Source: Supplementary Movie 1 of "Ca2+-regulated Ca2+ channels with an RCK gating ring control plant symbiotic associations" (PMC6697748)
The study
The authors examine the structure and function of a family of plant nuclear-envelope ion channels needed for legume-microbe symbiosis (CASTOR, POLLUX and DMI1), using crystallography, patch clamp, root nodulation assays and calcium imaging in human cells.

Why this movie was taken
It is the wild-type example in the calcium imaging assay. HEK 293 cells are transfected with a plasmid carrying full-length wild-type Medicago truncatula DMI1 and the cytosolic calcium sensor Yellow Cameleon 3.6 (CFP and YFP linked by calmodulin and M13 peptide; more calcium gives more FRET, so relatively more YFP and less CFP emission). The bath starts without added calcium; CaCl2 is added stepwise, 0 to 2 mM then 2 to 4 mM, 5-10 min apart. Confocal, 405 nm excitation, one scan every 7.5 s for 120 cycles (about 15 min). Single greyscale panel, no printed clock or scale bar. Not stated: which emission channel is shown, and the frames at which calcium is added.

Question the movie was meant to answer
Does the sensor signal in these cells change over time as bath calcium is raised, and if so, in which cells and with what time course?

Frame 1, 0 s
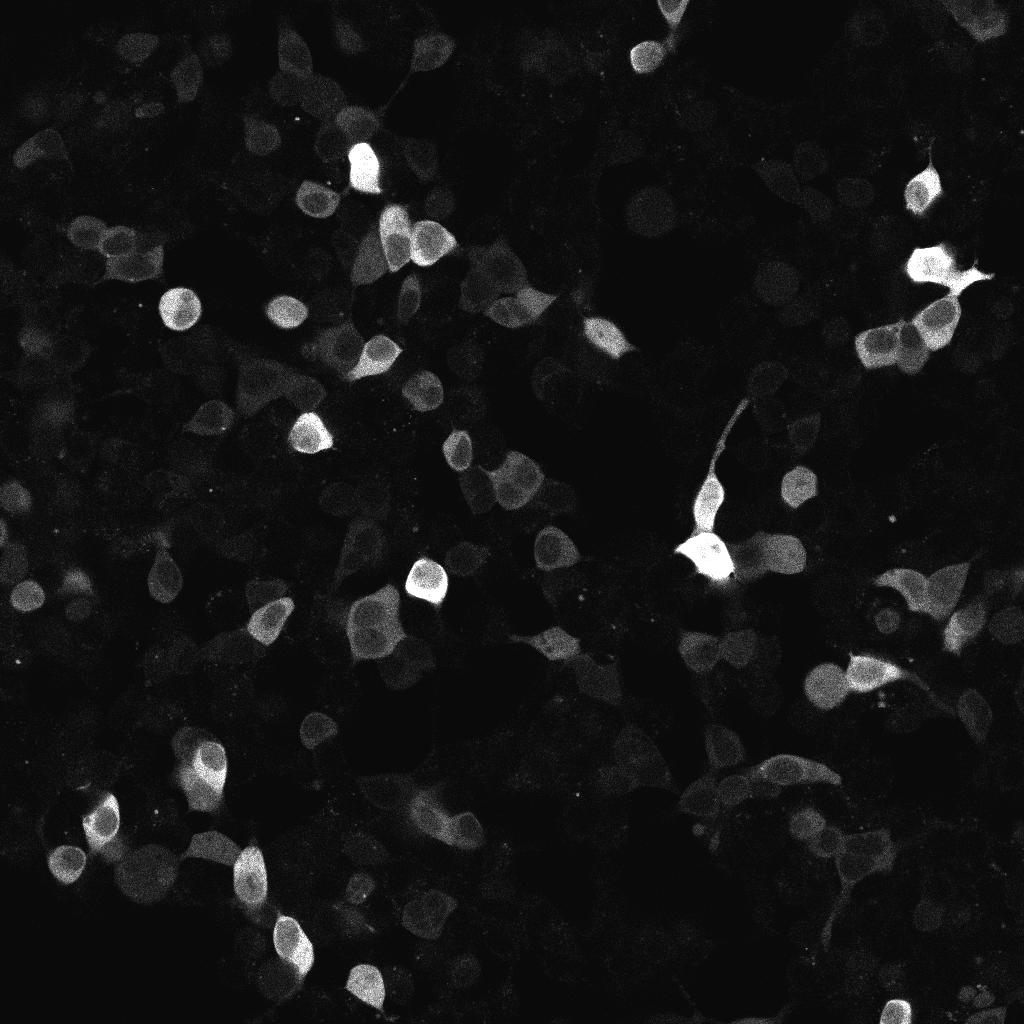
These are HEK 293 cells, a human line that normally lacks DMI1, transfected to make this *Medicago* channel along with the cytosolic calcium sensor Yellow Cameleon 3.6. In legume roots, DMI1 is a non-selective cation channel of the nuclear envelope that sets the pace of the nuclear calcium oscillations evoked by symbiotic signals (PMC11839481). Here the test is what cytosolic calcium does when bath calcium is raised. Cells hold resting calcium near 100 nM by pumping it out and into the ER. A rise can therefore come from two sides: entry across the plasma membrane, through DMI1 that has reached it or the cells' own store-operated channels, or release from the ER and the nuclear envelope that is continuous with it.

The sensor fills the cytoplasm and thin processes, while many nuclei appear as dimmer ovals, as expected for a protein of roughly 75 kDa that enters nuclear pores poorly. Neighbouring cells range from barely visible to saturated, most likely because they took up different plasmid doses. One emission channel cannot separate expression from FRET, so bright does not mean high calcium. A single scan also cannot tell a resting cell from one caught at a calcium peak; each cell must be its own baseline.

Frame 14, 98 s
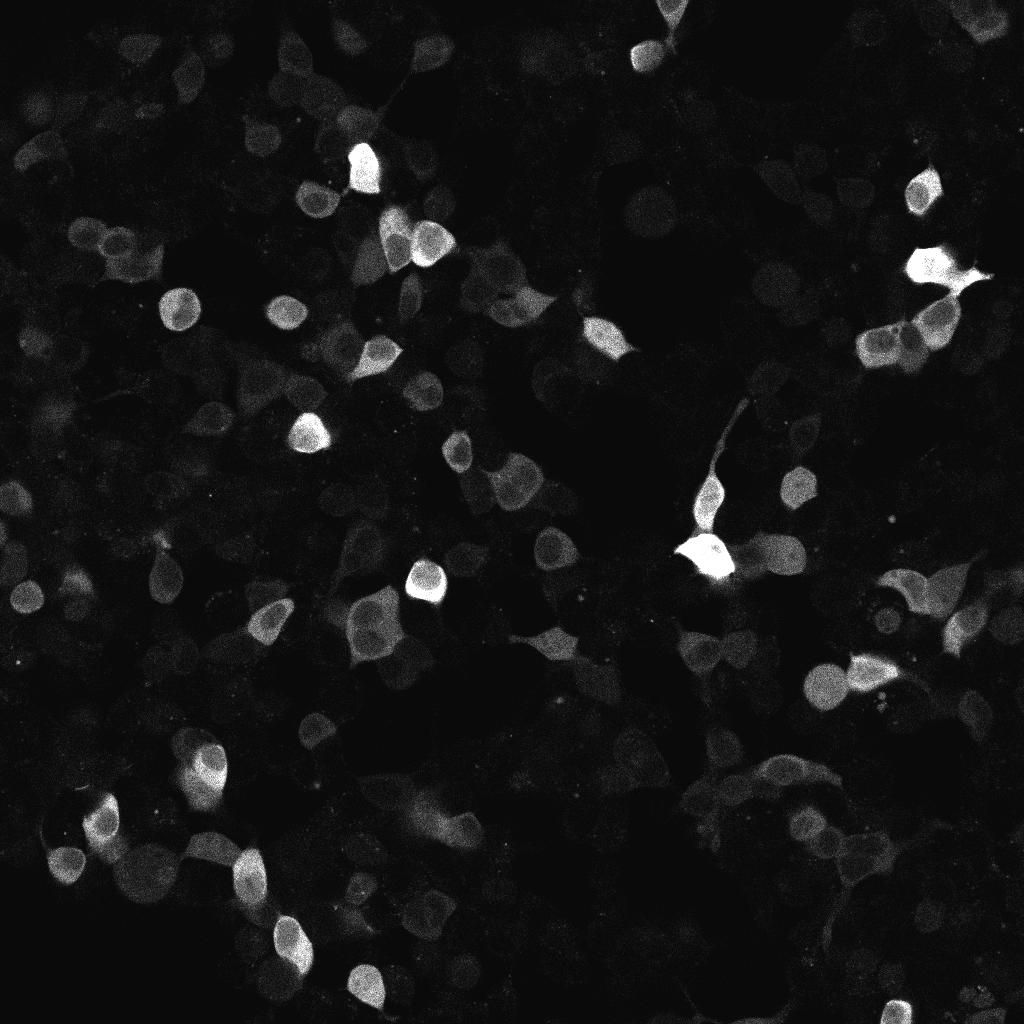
Many cells are already firing calcium transients in the first 98 s. Of 102 cells unsaturated and bright enough to follow, 50 show at least one brief rise of sensor signal, usually 15-30%, about seven rises per scan across the field. A typical rise appears within one 7.5 s scan and is nearly gone in the next. A very bright cell left of centre rises at about 8 and 22 s, and the spherical cell at the lower right at about 68 and 90 s. Each rise fills one whole cell, including its nucleus, while its neighbours stay flat, and no matching brief falls occur. Focus shifts or lamp flicker would not do that, so brief calcium spikes are the best reading. Upward peaks also suggest that the YFP (FRET) emission is the channel shown.

The cells fire out of step, so each seems to run its own release cycle. If calcium has not yet been added, the calcium probably comes from the ER and nuclear envelope, released through DMI1 or the cells' own IP3 receptors. Oscillations in many cell types can continue for many periods without calcium entry (PMC12341962).

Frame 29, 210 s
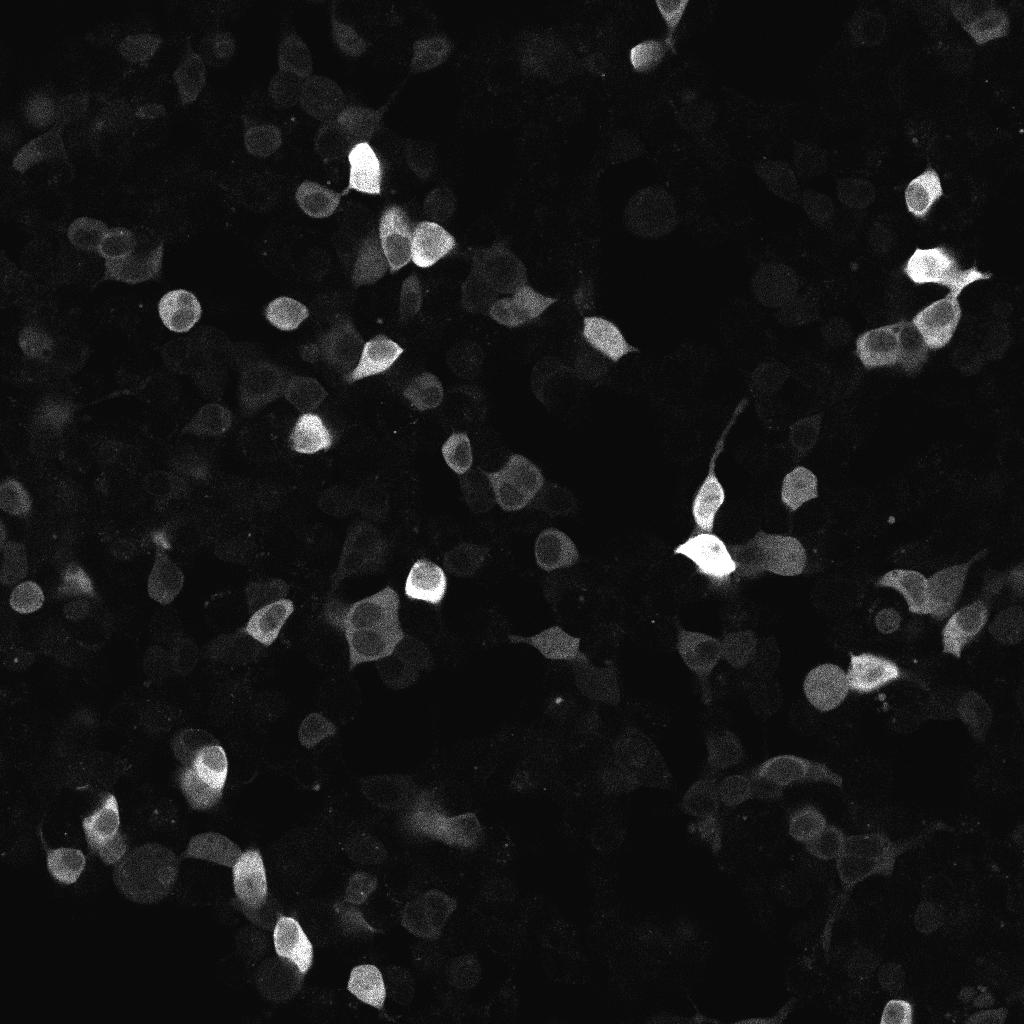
The cells keep spiking to 210 s at the same pace, about seven transients per scan, in 45 of the 102 cells followed. The spherical cell at the lower right rises at about 172 and 195 s, and the cell with paired nuclei near the centre also rises at about 195 s. Six cells fire their first detectable transient in this interval, but others fall silent, so the active population hardly grows. Many cells remain flat throughout, which shows that the spikes are decided cell by cell.

Because each spike collapses in one or two scans, the cells must clear calcium quickly, probably by pumping it back into the ER and out across the plasma membrane. The steady rate gives no sign that bath calcium changed in this interval, or that any such change altered spiking.

Between spikes, the median cell has lost about 3% of its starting signal. This slow, smooth decline is shared by most cells and probably reflects bleaching or focus drift rather than falling calcium.

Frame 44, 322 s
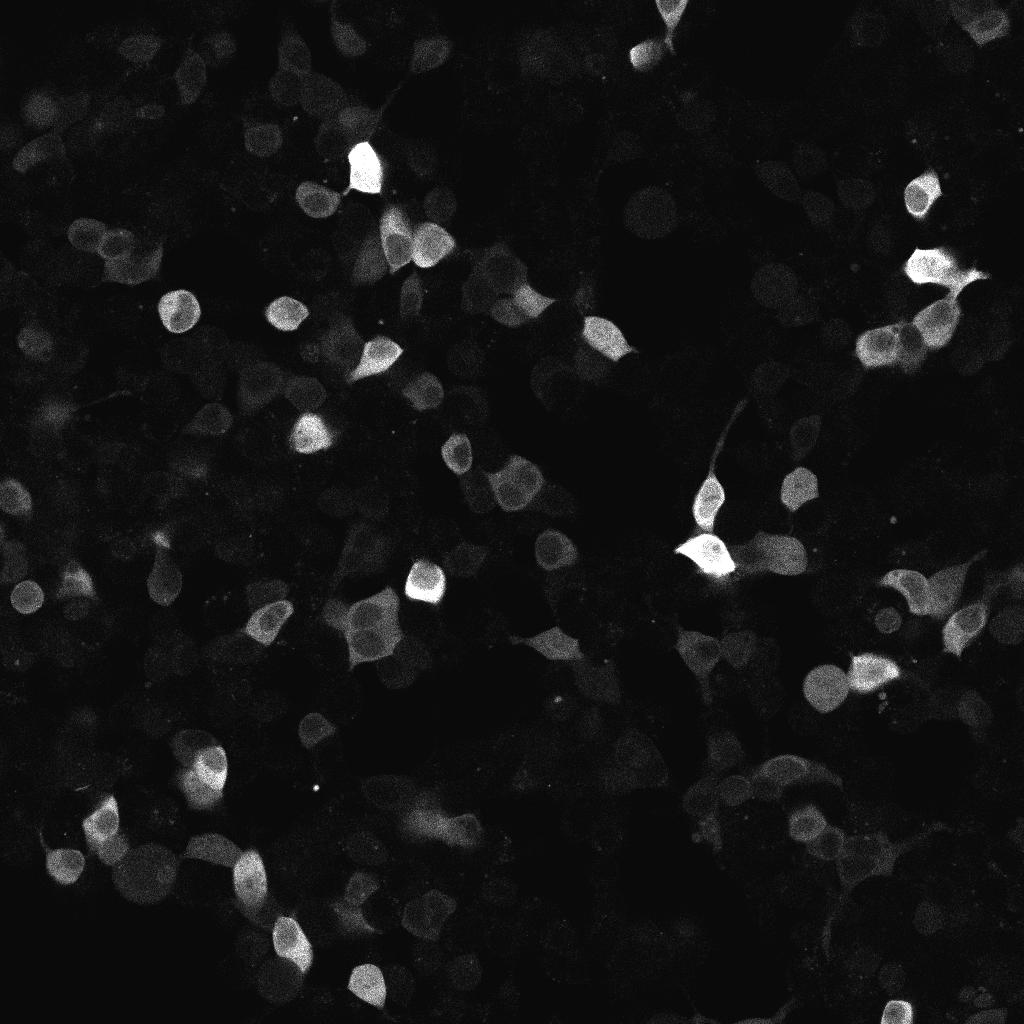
The cells continue to spike individually through 322 s, with 47 of 102 active and the rate still near seven to eight per scan. One cell left of centre stays raised from about 308 to 322 s, longer than the usual single scan, so release or clearance can occasionally be drawn out.

What looks like one spindle-shaped cell in the upper centre is probably two overlapping cells. At 322 s the pointed part brightens by about a third within one scan, all at once, while the adjoining rounded part does not follow. The boundary therefore becomes sharp because one cell is at a calcium peak and its partner is not. Calcium would normally spread through a single cytosol within seconds, so this difference argues for two separate cells, not for cytoplasm shifting inside one. The pointed cell had already made similar rises at about 128 and 195 s.

No wave passes from cell to cell. The active cells are probably not driving one another, and the spike rate still shows no step that would mark a calcium addition.

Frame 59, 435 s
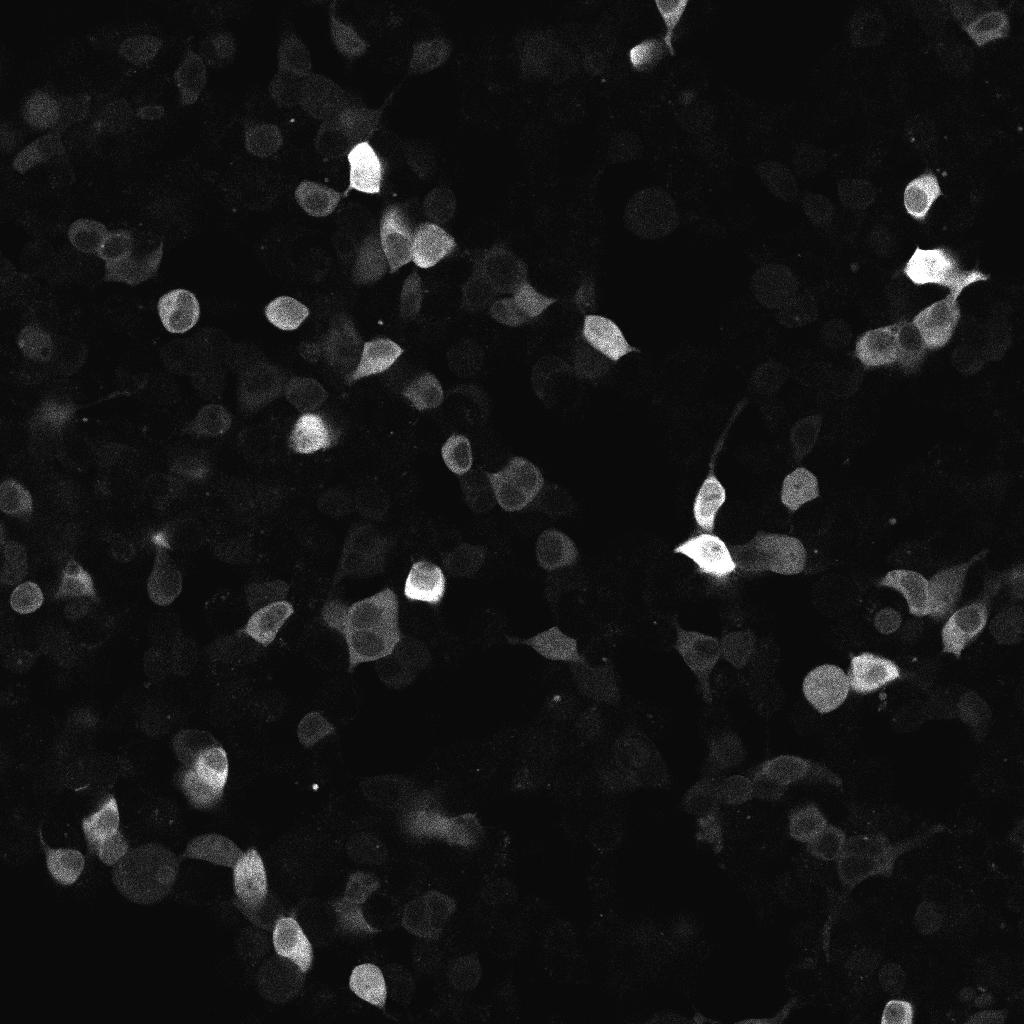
The cells are still spiking at 435 s, with 52 of 102 active and the rate unchanged. The pointed cell in the upper centre comes down from its peak, rises again at about 338-345 and 398 s, and is back at baseline by the end. Its reversals are repeated calcium transients beside a quieter overlapping neighbour.

The central cell with two nuclei, silent until now, fires once: its signal jumps by about 32% at 412 s, is still about 20% up at 420 s, and returns to baseline by about 435 s. The fast rise and slower fall fit sudden release or entry followed by pumping. Sensor-poor nuclei and surrounding cytoplasm brighten by nearly the same fraction, so calcium reaches both compartments, as expected if it passes freely through nuclear pores.

The spherical cell at the lower right fires at about 345, 360, 375 and 390 s, an almost regular 15 s rhythm. That is only two scans per cycle, so faster activity could be missed. If calcium has already been added, it has not visibly changed the number or size of the spikes.

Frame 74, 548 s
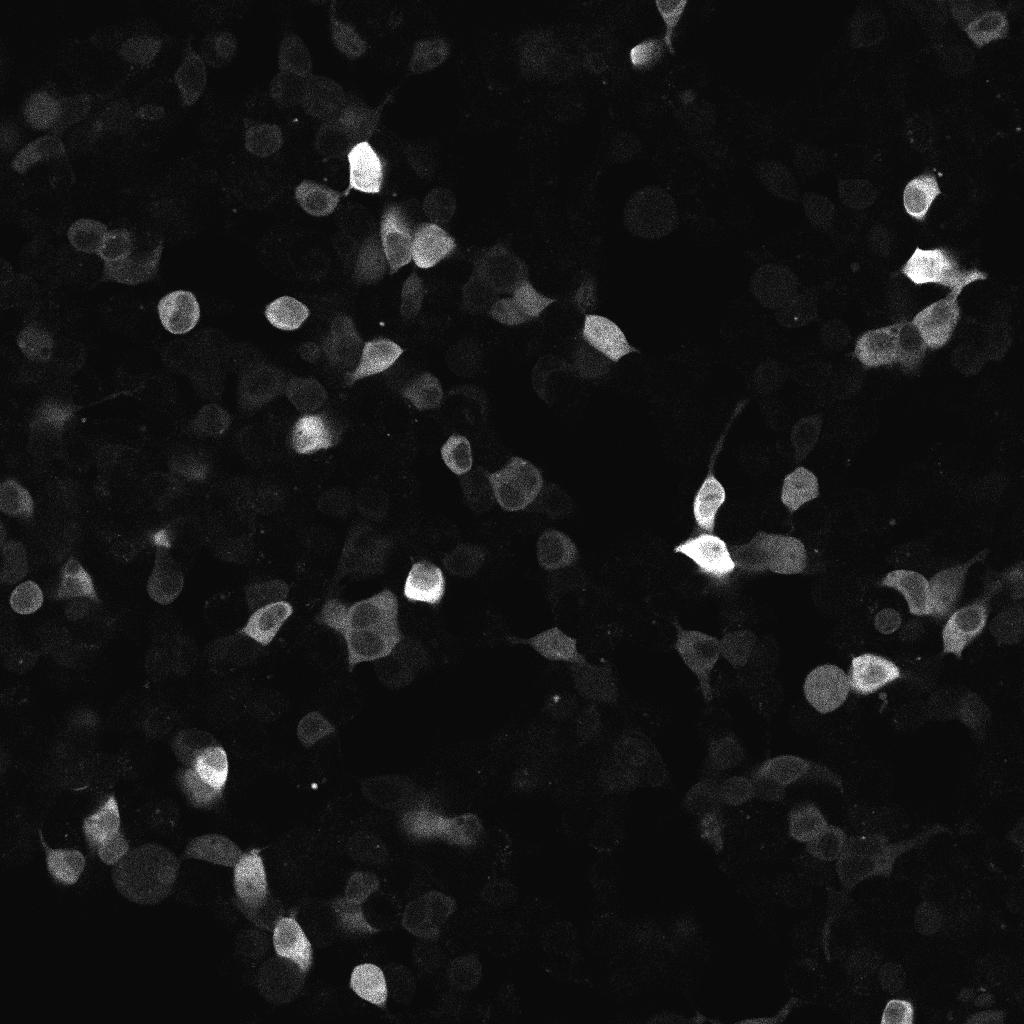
The cells hold the same spiking pace to 548 s, with 47 of 102 active and about seven transients per scan. At about 472 s the polygonal cell near the saturated cell rises by 35% and needs two scans to settle, and the spherical cell at the lower right fires in the same scan. Such coincidences are no more frequent across the field than chance, so the spikes remain independent. No shared step appears that could mark calcium reaching the bath.

The median cell has now lost about 9% of its between-spike signal. The slow loss is spread smoothly over minutes, unlike the spikes, and fits bleaching or focus drift.

The spherical cell keeps a nearly even signal with no sensor-poor nucleus. It may be in mitosis, when nuclear envelope breakdown lets the sensor mix throughout, but a rounded, loosely attached cell is equally possible. Its repeated transients show that it is alive and still releasing and clearing calcium.

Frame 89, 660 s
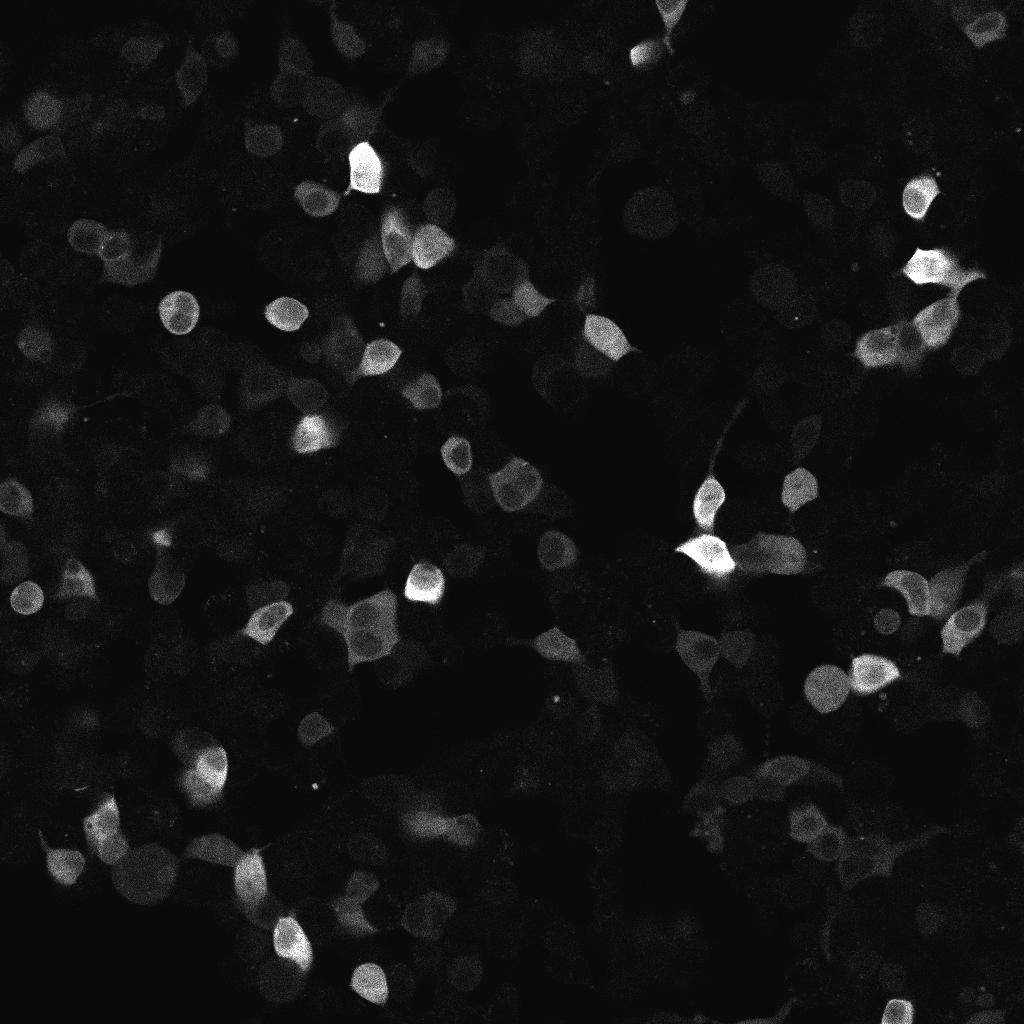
The cells keep spiking through 660 s, with 43 of 102 active and about six transients per scan, a dip within chance variation. If both additions fall within this recording at least 5 min apart, 2 mM calcium is already in the bath. Neither the number of firing cells nor the size of their spikes has risen, so outside calcium probably is not what limits the rate. The spikes could be set by release from the ER and nuclear envelope, with entry only keeping stores filled. The recording cannot say whether DMI1 or the cells' own IP3 receptors open the path.

The spherical cell at the lower right fires at about 570, 592 and 645 s and stays round and evenly filled, with no cleavage furrow. That does not decide between mitosis and loose attachment, because mitosis usually lasts much longer than this interval.

One faint cell in the lower right puts out new lobes while its neighbours keep their outlines, which fits local blebbing better than a focus change. Most other cells keep their shapes.

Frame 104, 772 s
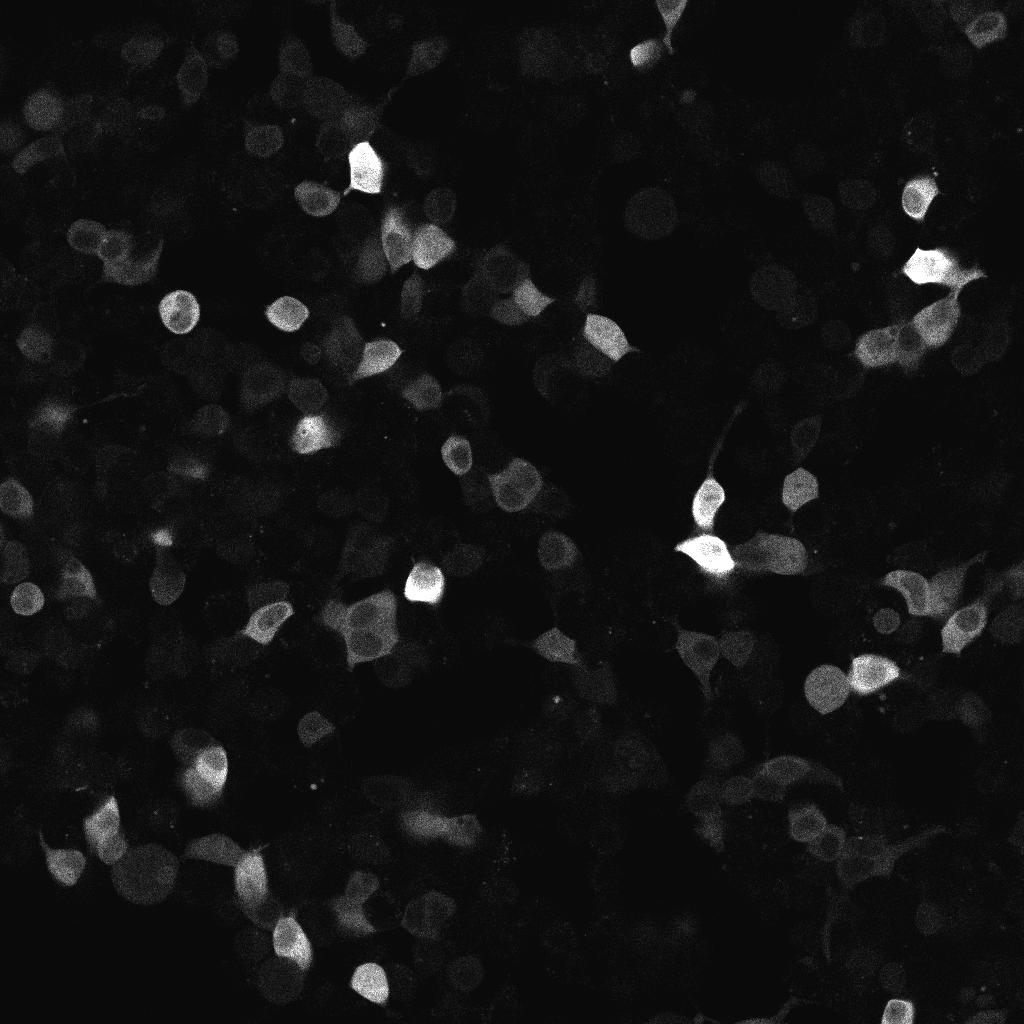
The cells spike as before to 772 s, with 47 of 102 active and seven to eight transients per scan. If both additions fall within the recording, the bath already holds at least 2 mM calcium and may have reached 4 mM. Doubling outside calcium adds little to a driving force that is already large, which fits the unchanged spike size, although a sensor near the top of its range could also hide taller peaks.

The pointed cell in the upper centre fires at about 698, 758 and 772 s, so it is caught at a peak as the interval ends. The spherical cell at the lower right slows to one clear transient, at about 728 s, and remains undivided. Cells therefore change pace individually.

The faint lobed cell in the lower right draws its lobes in again and looks smoother, which fits reversible blebbing better than progressive death. A bright cell left of centre keeps one or two small sensor-poor spots, possibly vacuoles in the optical section, and still fires at about 675 and 728 s.

